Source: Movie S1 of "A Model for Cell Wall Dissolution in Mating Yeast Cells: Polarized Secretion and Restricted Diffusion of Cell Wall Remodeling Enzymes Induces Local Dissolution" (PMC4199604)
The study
The authors expose haploid Saccharomyces cerevisiae to synthetic mating pheromone in different physical environments (free in liquid, attached to one surface, or held between two impermeable surfaces) and study how the cell wall is controlled during mating.

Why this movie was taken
It is one of three independent recordings of the same basic condition. MATa bar1Δ cells, which lack the protease that breaks down α-factor, are held in a microfluidic flow chamber between a glass floor and a silicone ceiling about one cell height apart. Medium with 50 nM α-factor (the pheromone made by MATα cells) is perfused throughout; no mating partner is present. Single panel, differential interference contrast, 20x air lens, room temperature; no fluorescent marker is shown. One image every 10 min for five hours; the printed clock is in h:min. White arrows were added by the authors to point out individual cells. Scale bar 10 µm.

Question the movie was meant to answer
How do individual cells confined between two surfaces respond to five hours of pheromone, in shape, size and condition, and do all cells respond alike?

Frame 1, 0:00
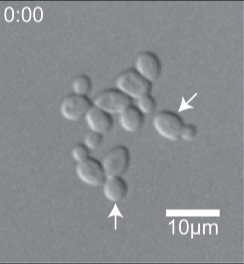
These are haploid MATa yeast cells, each a turgid protoplast held in by a glucan, mannoprotein and chitin wall that must be loosened and rebuilt wherever the cell grows. From other work, α-factor binds the receptor Ste2, and the freed Gβγ drives a MAP kinase cascade ending in Fus3. Far1 then blocks the cycle in G1, while Cdc42 and actin focus secretion on one site and push out a mating projection (a shmoo). There the wall is remodelled and thinned for fusion, a risky step if no partner arrives. Without Bar1 these cells cannot degrade the pheromone, and perfusion keeps it uniform, so the signal should be sustained and without a gradient. The experiment asks how growth and wall integrity hold up when floor and ceiling also confine the cell.

For now the cells still look like an asynchronous, vegetatively growing population. Several carry buds, including the arrowed mother with a small bud, whereas others are round or oval with no visible bud; the second arrowed cell is round and touches a larger neighbour, perhaps its mother. None has a clear projection, and all have smooth, intact outlines. Cells already budded will probably finish division before arresting, so responses may start at different times.

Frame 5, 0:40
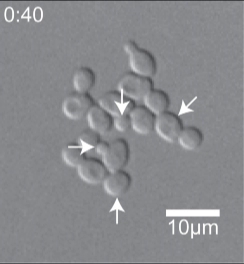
Most growth in the first 40 min is still division, because many cells had already entered the cycle when pheromone arrived. The outermost cell of the upper group, unbudded at first, drew out to a point within 20 min and now ends in a small knob set off by a slight waist. This is more likely a new bud than the first mating projection, although its tapered base leaves some doubt.

Other cells are clearly dividing. The arrowed mother's bud has widened from under 3 to over 4 µm, and two newly arrowed knobs, which appeared in the last 20 min or so, look like small buds. Their mothers had probably passed Start, when G1 Cdk activity promotes Far1 destruction; such cells finish the cycle despite pheromone and arrest in the next G1 (PMC3352082). Crowding hides which cell bears the upper knob.

The lower arrowed round cell has enlarged without a projection, consistent with G1 growth. No cell has burst.

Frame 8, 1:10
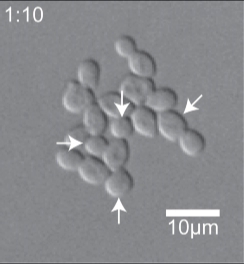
Cells that had already committed to division are still building buds, while several unbudded neighbours seem to be starting polarised growth. The knob on the outermost cell of the upper group has swollen into a sphere about 4 µm across, joined by a pinched neck, as a bud does. The two arrowed knobs have also widened, from just over 2 to almost 4 µm, supporting their identity as buds. Septins typically hold a bud neck narrow while secretion spreads over the bud and rounds it, whereas a shmoo tip stays continuous with its cell body.

Meanwhile, the large cell at the group's left edge has gained a blunt shoulder, its upper neighbour has become pear-shaped, and a cell beside the upper arrowed bud has become pointed. These are probably early, broad projections oriented by Cdc42, although crowding could contribute and a new bud could begin similarly. The lower arrowed cell remains round. No cell has burst.

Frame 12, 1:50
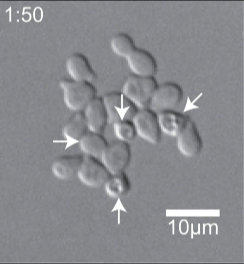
Three arrowed cells have now failed one after another. The lower round cell collapsed by 1:20, the upper-right mother by 1:40 and the upper arrowed bud by 1:50. Each changed within one 10-min interval from smooth and full to shrunken and coarse inside, as expected when wall and membrane rupture, turgor is lost and cytoplasm leaks out. The mother had pushed out a blunt shoulder beside her bud neck in the 20 min before she failed, and her contents then drew back, leaving a pale, empty-looking corner. The other two were still round, so lysis does not seem to require a projection. Wall-loosening enzymes may have outpaced synthesis, perhaps because nearby surfaces limited their escape, but nothing here reports them. The staggered timing argues against one chamber-wide shock.

The mother's daughter stays intact and elongates, so cytokinesis had probably already separated their cytoplasms. The fourth arrowed cell has enlarged without failing.

Elsewhere, the left-edge cell and its upper neighbour have sharpened into tips continuous with their bodies, supporting the shmoo reading, and the lower-left cell now tapers too. Two neighbours looked shrunken at 1:30 but recovered, so I do not count them as lysed.

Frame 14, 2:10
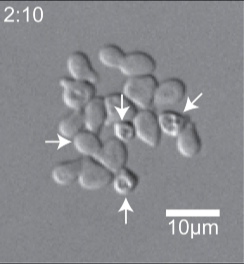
No further cell has failed by 2:10, while survivors continue to polarise. The left-edge cell, smooth at 2:00, suddenly shows coarse, high-contrast contents, but unlike the three collapsed cells it keeps its full outline and its tip. Its wall and turgor therefore seem largely intact; vacuole rearrangement, a slight focus change or brief leakage could each explain it, and I do not count it as lysed. The collapsed cells have not refilled, which supports irreversible loss of turgor.

The fourth arrowed cell stays smooth and oval. The pear-shaped neighbour that probably bore it has straightened its flank between this cell and the dead lower one, which now lie about 1 µm further apart, consistent with turgid cells pushing as they grow. Just above the dead upper bud, a crowded cell has drawn its corner into a narrow tip along the corpse, probably a projection. The lower middle cell is becoming angular. The topmost budded pair has turned without separating.

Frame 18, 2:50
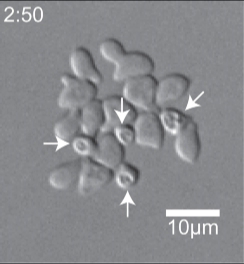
The fourth arrowed cell has now lysed as well: full at 2:10, it had collapsed by 2:20 to a small, refractile remnant that never refilled, again the abrupt turgor loss expected when wall and membrane give way. Its pear-shaped neighbour, probably its mother, stayed smooth and full, so the two cytoplasms had probably already been separated.

The left-edge cell is clearly alive. Its contents have smoothed again since 2:10 and it has begun to push out a second tip, which needs turgor and active secretion.

Most survivors keep growing at polarised sites. The topmost mother projects beside her bud neck, the lower middle cell has sharpened to a point, the cell above the dead upper bud has lengthened its narrow tip along the corpse, and the cell on that corpse's other side has broadened its tip into a blunt, two-cornered end. Tips point in different directions, as expected in uniform pheromone, where Cdc42 lacks a gradient to follow and can probably relocate.

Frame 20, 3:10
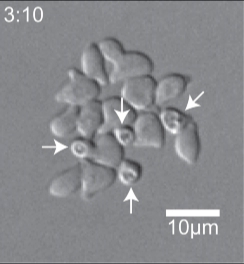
The survivors remain intact and keep sending wall growth to polarised sites, and no further cell has lysed, so the count stays at the four arrowed corpses. After four failures between 1:20 and 2:20, this quiet spell suggests the remaining cells have so far balanced wall loosening with synthesis, although they may simply be failing later.

The left-edge cell's lower-left side has drawn out into a broad cone while its narrower tip persists, strengthening the case that it is alive with two projections. The cell just above the right-hand corpse has formed a small point on its far side, and the dead mother's daughter has a sharper free end. The two-cornered cell now flares at both corners, perhaps because secretion is divided or wandering between them.

The upper-left shmoo swung about 1.5 µm against the topmost bud between 3:00 and 3:10, as the left-edge cell turned beneath it. Pushing by growing neighbours probably moved both; attraction between these same-mating-type cells is unlikely.

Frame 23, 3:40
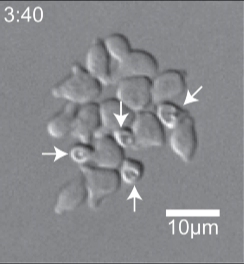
The survivors are now concentrating wall growth into narrower tips, and several have opened additional sites. The left-edge cell's broad cone has drawn out into a small-ended point while its older tip persists. Below it, the outermost left-hand cell has narrowed its inner end into a finger reaching toward the left-edge cell, and its neighbour has extended a short tip toward the left-hand corpse. The upper-left shmoo has formed a small point at its opposite end, beside the topmost bud. The lower-left cell stayed blunt until 3:30 and gained a distinct nub by 3:40; this is probably a refocused projection, although a new bud cannot be excluded so soon. The lower middle cell has lengthened its point into a stubby process.

In other work, prolonged α-factor makes yeast form several projections one after another (PMC2735001). Here Cdc42 and exocytosis have probably been refocused or moved in the absence of a gradient.

No new lysis has occurred since 2:20, even with wall being remodelled at these tips. Wall repair, perhaps through Pkc1 and Slt2, may be keeping pace, but survivors could also differ in pheromone response or local confinement.

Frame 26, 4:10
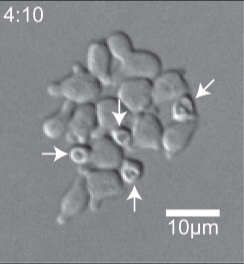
The survivors are still alive and extending narrow tips, with no new lysis in this half hour. The left-edge cell's lower cone has lengthened into a short process with a rounded end, while its older tip persists. The lower-left cell has lengthened too and narrowed at its inner end, but its nub remains under 2 µm wide. The early buds roughly doubled in width in about the same time, so this favours a projection, although a slow bud remains possible. The lower middle cell keeps its stubby process and now has a small tip near the left-hand corpse, suggesting secretion at a second site.

The dead mother and her living daughter hinged abruptly between 3:40 and 3:50, then stayed put. They still meet at their outer corner, probably through remaining septum wall. Growth pressure from neighbours may have released suddenly. The daughter stayed smooth and turgid and now shows a small tip at her free end.

The upper-left shmoo's small point beside the topmost bud has merged into a broad, flat end, as if secretion there had spread rather than stayed focused.

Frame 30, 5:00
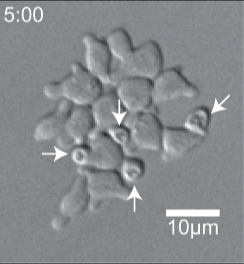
The surviving cells keep opening new growth sites, and one has probably pushed a corpse aside. The cell above the right-hand corpse became a wedge between 4:10 and 4:40. By 5:00 it had a narrow tip where the dead mother had lain, and she had moved outward by over 3 µm, more than 2 µm of that in the last 20 min. Turgor-driven tip growth could supply that push, although her daughter also turned. The two still meet at their outer corner.

The upper-left shmoo's flat end has been refocused into a clear tip at its outer corner, away from the bud, so the growing site there has probably moved. The lower middle cell has drawn out a third projection beneath the lower corpse. The topmost mother's lobe has risen beside her bud. The lower-left cell's nub has enlarged and rounded, keeping a slow bud possible.

Four of about 18 cells lysed, all by 2:20, so responses clearly differ. Survivors sustained polarised growth without visible lysis, perhaps because wall repair matched loosening; early deaths may reflect cell-cycle state, local confinement or weaker repair.

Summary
In these MATa yeast, α-factor should act through Ste2 and the MAP kinase cascade to arrest the cycle in G1 and direct Cdc42-guided wall growth. Loss of Bar1 and perfusion keep the signal sustained and without a gradient. Turgor then tests every wall being loosened. At 0:00 the cells looked vegetative and asynchronous. Until about 1:10, cells already committed to division kept enlarging buds, while unbudded neighbours enlarged or began broad projections. Between 1:20 and 2:20, four arrowed cells abruptly collapsed (by 1:20, 1:40, 1:50 and 2:20) and never refilled, which fits wall and membrane rupture. Survivors kept growing. By 2:50 the left-edge cell had begun a second projection, and by 3:40 tips were narrower, with some cells opening further sites. By 5:00 the lower middle cell had three projections and the upper-left shmoo was pointed at both ends. Pushing by growing cells probably displaced neighbours and one corpse. No lysis was seen after 2:20, perhaps because wall repair kept pace.

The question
Partly answered. Confined cells do not all respond alike. About 4 of 18 collapsed to coarse, refractile remnants, while the rest stayed full and most became pointed or formed several projections, in differing directions. Three of the four were round or oval when they failed, and the mother had only a blunt shoulder, so lysis does not require a long projection. Nor does a projection protect: in companion Movie S2 a cell with a long one collapsed at 2:50. The quiet spell after 2:20 is not general either, since two cells in Movie S3 failed at 3:40 and 4:10. In Movie S4, with 1 M sorbitol, many cells collapsed within 10 min of its removal, which supports bursting by turgor as the cause of death. The movie cannot say why these particular cells died or whether confinement was responsible, because it contains no unconfined or pheromone-free control. Crowding blurs some boundaries, and no dye confirms membrane rupture.

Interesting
First, the dead cells may have divided recently: two appeared as buds during the movie, one was a mother finishing a bud, and one was perhaps a daughter. The two late deaths in Movie S3 were also buds formed in pheromone. Septum-degrading enzymes, including Ace2-dependent Cts1 in daughters (PMC2756959), might add to pheromone-induced wall loosening. Confidence is low because other buds survived; synchronise cells, mark septins, and compare ace2Δ.

Second, two cells around 1:30 and the left-edge cell at 2:10 looked abnormal, then recovered. In Movie S2 a cell turned coarse at 2:00, smoothed by 2:10, then collapsed at 2:50. This could be brief leakage followed by Pkc1-dependent repair, vacuole rearrangement, or merely a focus change. In mating mutants, cells that shrink and re-swell have been read as partial loss of cytoplasm (PMC12363806). Confidence in repair is low; image propidium iodide, calcium and Pkc1 at short intervals, with focal stacks.

Third, old tips persisted while new ones formed, as in the left-edge cell from 2:50 to 5:00. I am fairly confident of this, but not whether sites grow together or alternate; under α-factor they are reported to form in sequence (PMC2735001). Cdc42-GTP and exocyst reporters would distinguish them; a gradient should reduce extra sites if they arise from lost directional information.

